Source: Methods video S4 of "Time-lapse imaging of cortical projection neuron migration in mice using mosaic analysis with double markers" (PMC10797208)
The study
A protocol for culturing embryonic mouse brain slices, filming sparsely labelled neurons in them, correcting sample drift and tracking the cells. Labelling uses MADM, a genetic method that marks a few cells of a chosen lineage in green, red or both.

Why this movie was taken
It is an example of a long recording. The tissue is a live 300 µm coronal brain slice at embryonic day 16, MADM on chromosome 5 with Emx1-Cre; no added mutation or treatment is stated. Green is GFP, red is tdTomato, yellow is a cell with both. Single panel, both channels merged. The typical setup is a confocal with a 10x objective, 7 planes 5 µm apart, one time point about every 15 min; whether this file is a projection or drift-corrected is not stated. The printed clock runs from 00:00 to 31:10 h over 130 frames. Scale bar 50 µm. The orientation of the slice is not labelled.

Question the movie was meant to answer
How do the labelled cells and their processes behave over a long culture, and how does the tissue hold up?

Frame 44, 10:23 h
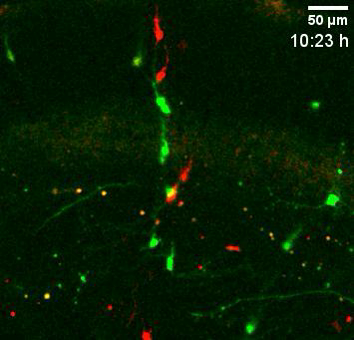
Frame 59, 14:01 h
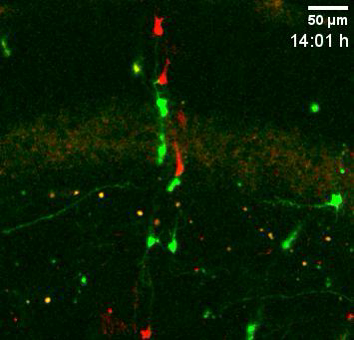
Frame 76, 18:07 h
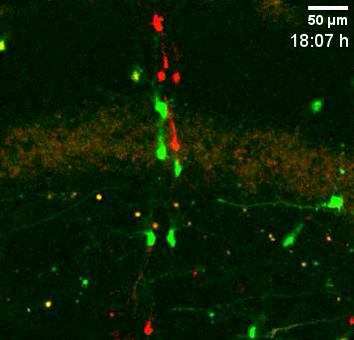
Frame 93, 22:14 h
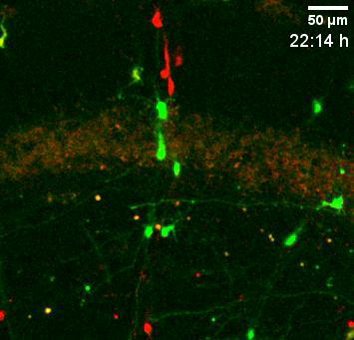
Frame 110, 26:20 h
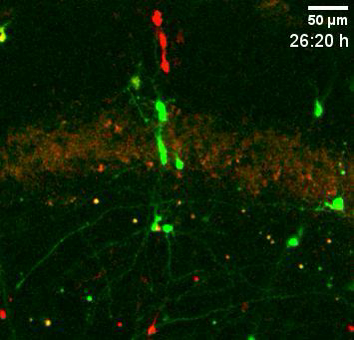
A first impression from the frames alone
The GFP follower moves only while it touches the tdTomato neuron ahead, and stops when that neuron pulls away. Frames: the GFP cell holds its position for about 10-12 h. The tdTomato neuron then slides over it, and from about 12:19 h the GFP cell stretches toward the departing rear of that neuron. The two advance end to end until about 17:38 h, the GFP cell gaining very roughly 25-30 µm. A gap opens by 18:07 h. The tdTomato neuron later runs at about 30 µm/h, while the GFP cell stays essentially fixed for the remaining 13 h. Inference: the leader may tow or stimulate its follower through adhesion, or by leaving a trailing process as a track. This contrasts with the earlier note that each cell's motility is regulated separately. Alternatives are coincidence, a shared moving substrate, or the follower simply stopping at the band's edge.

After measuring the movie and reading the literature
Two touching neurons advance together; towing not shown
In a living mouse brain slice, one green neuron moved about 32 µm nose-to-tail behind a red one and stayed put after the red one left, but another green neuron with no labelled neuron ahead made a longer move at an overlapping time, so towing by the leader is not shown.

Newborn cortical neurons climb toward the brain surface in steps separated by pauses. The first reader saw a green neuron that seemed to move only while touching the red neuron ahead.

The cause cannot be tested here: there is no z-stack to prove contact, no ablation, no adhesion block, and only one pair. The sequence itself is real. The green cell waits for about 11 h, moves 32 µm at about 5 µm/h between 11.5 and 18.0 h, then stays put. For about six hours its front stays within 5 µm of the red cell's rear. The red cell then leaves and later reaches 24 µm/h. Debris hardly moves, and the green channel alone shows the cell stretching and moving, so drift and bleed-through are unlikely.

Towing fares worse. The cells overlap in projection for about three hours before the green soma moves. Its advance is mostly over by frame 71, while contact lasts to frame 75, although the fitted stop is too broad to settle the order. Their steps are uncorrelated during contact, a weak test because steps are near pixel size. Of two other mobile green cells below the band, one moved 47 µm with no labelled neuron ahead, and one first moved deeper beside the red cell that was moving up. In the two independent movies, a red cell directly ahead did not predict green velocity (r=0.07 and -0.03), while the yellow-cell control gave 0.88 and 0.95. There, 61 of 76 fast green bouts had no labelled cell ahead. Unlabelled neighbours remain invisible throughout.

Some results go against my own reading. Start and stop match the red cell's passage and departure within about two frames, which simple coincidence explains poorly. A queue does not say why the green cell failed to advance once the road was clear. The band's deep edge fits this cell's stop but not the lower-right cell's. Six leader departures in the other movies were uninformative, because no follower was advancing beforehand.

On balance, two neurons using one route, the second making its own slow bout, is most likely (about 70%). The shared track is inferred. Towing or contact stimulation stays at about 14%.

The paper describes this video through its axons and length, and its two figures are workflow drawings. Saltatory movement is established. Contact restarting a paused neuron is published for zebrafish granule cells, and the same laboratory has discussed pushing, pulling and piggybacking. What remains new is one pair, cause unknown.

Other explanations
1. Contact-dependent towing or stimulation: about 14%. For: matched onset and offset, edges abutted about 6 h in 1 of 1 pair, follower's process lying along the leader's rear. Against: unled movement, no step correlation, slowing before separation, no group effect, each with limited power.
2. Shared regional cue at about 8-20 h: about 10%. For: follower and lower-right cell move in overlapping windows. Against: onsets differ by about 15 frames; GFP cells at y about 105 and 148 px stay static and lower-left moves little in frames 48-60.
3. Declining health after a long culture ending the follower's bout: about 3%. For: the paper warns of this after 12 h. Against: the red leader speeds up at that time; follower brightness or fragmentation not measured.
4. Drift, bleed-through or tracking error: about 3%. Against: near-static debris; the green channel alone shows the cell stretch and move.

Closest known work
Nearest: PMC2766073 (opened in part). Zebrafish cerebellar granule neurons migrate in Cadherin-2-dependent chains, and donor cells paused for hours resumed when touched by a moving chain. Same: stalled neuron restarting on contact. Different: zebrafish cerebellum without glial guides, genetics; a stop on detachment is not in the passages read.
PMC10939316 (opened in part): same laboratory, E16 MADM slices. Discusses less agile mutant cells being passively pushed, pulled or piggybacking. Speculation; no pair measured in the passages read.
PMC7545535 (opened in part): review; effects of migrating cortical neurons on each other called unclear.
PMC2440755 (opened in part): saltatory cortical neuron migration; slower cells 6-26 µm/h, speed set by step frequency. Culture, 30-min imaging.
Left as new: one cortical pair with matched start and stop, cause untested.

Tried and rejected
- Drift: debris near-static.
- Bleed-through: green channel viewed alone. Compression darkens green under red; edges probably uncertain by 2-3 px (judged by eye).
- Step correlation with time-shift null: nothing, low power.
- Pair velocities in S2 and S3 with yellow-cell control: no head-to-tail effect; few fast leaders (23 and 14 observations), and the tissue is denser and MADM-11.
- Green bouts with and without a cell ahead: 61 of 76 unled. Mislinked tracks may inflate the bout count.
- Departure events: 6 found, 0 usable; uninformative, not negative.
- Red track before frame 52 discarded (merges with the first red cell). Lower-right and lower-left tracks merge by about frame 105-110, so later values are not used.
- A horizontal red streak passes just above the lower-right cell in frames 22-42, overlapping its onset; it is no radial leader, but contact with it is not excluded.

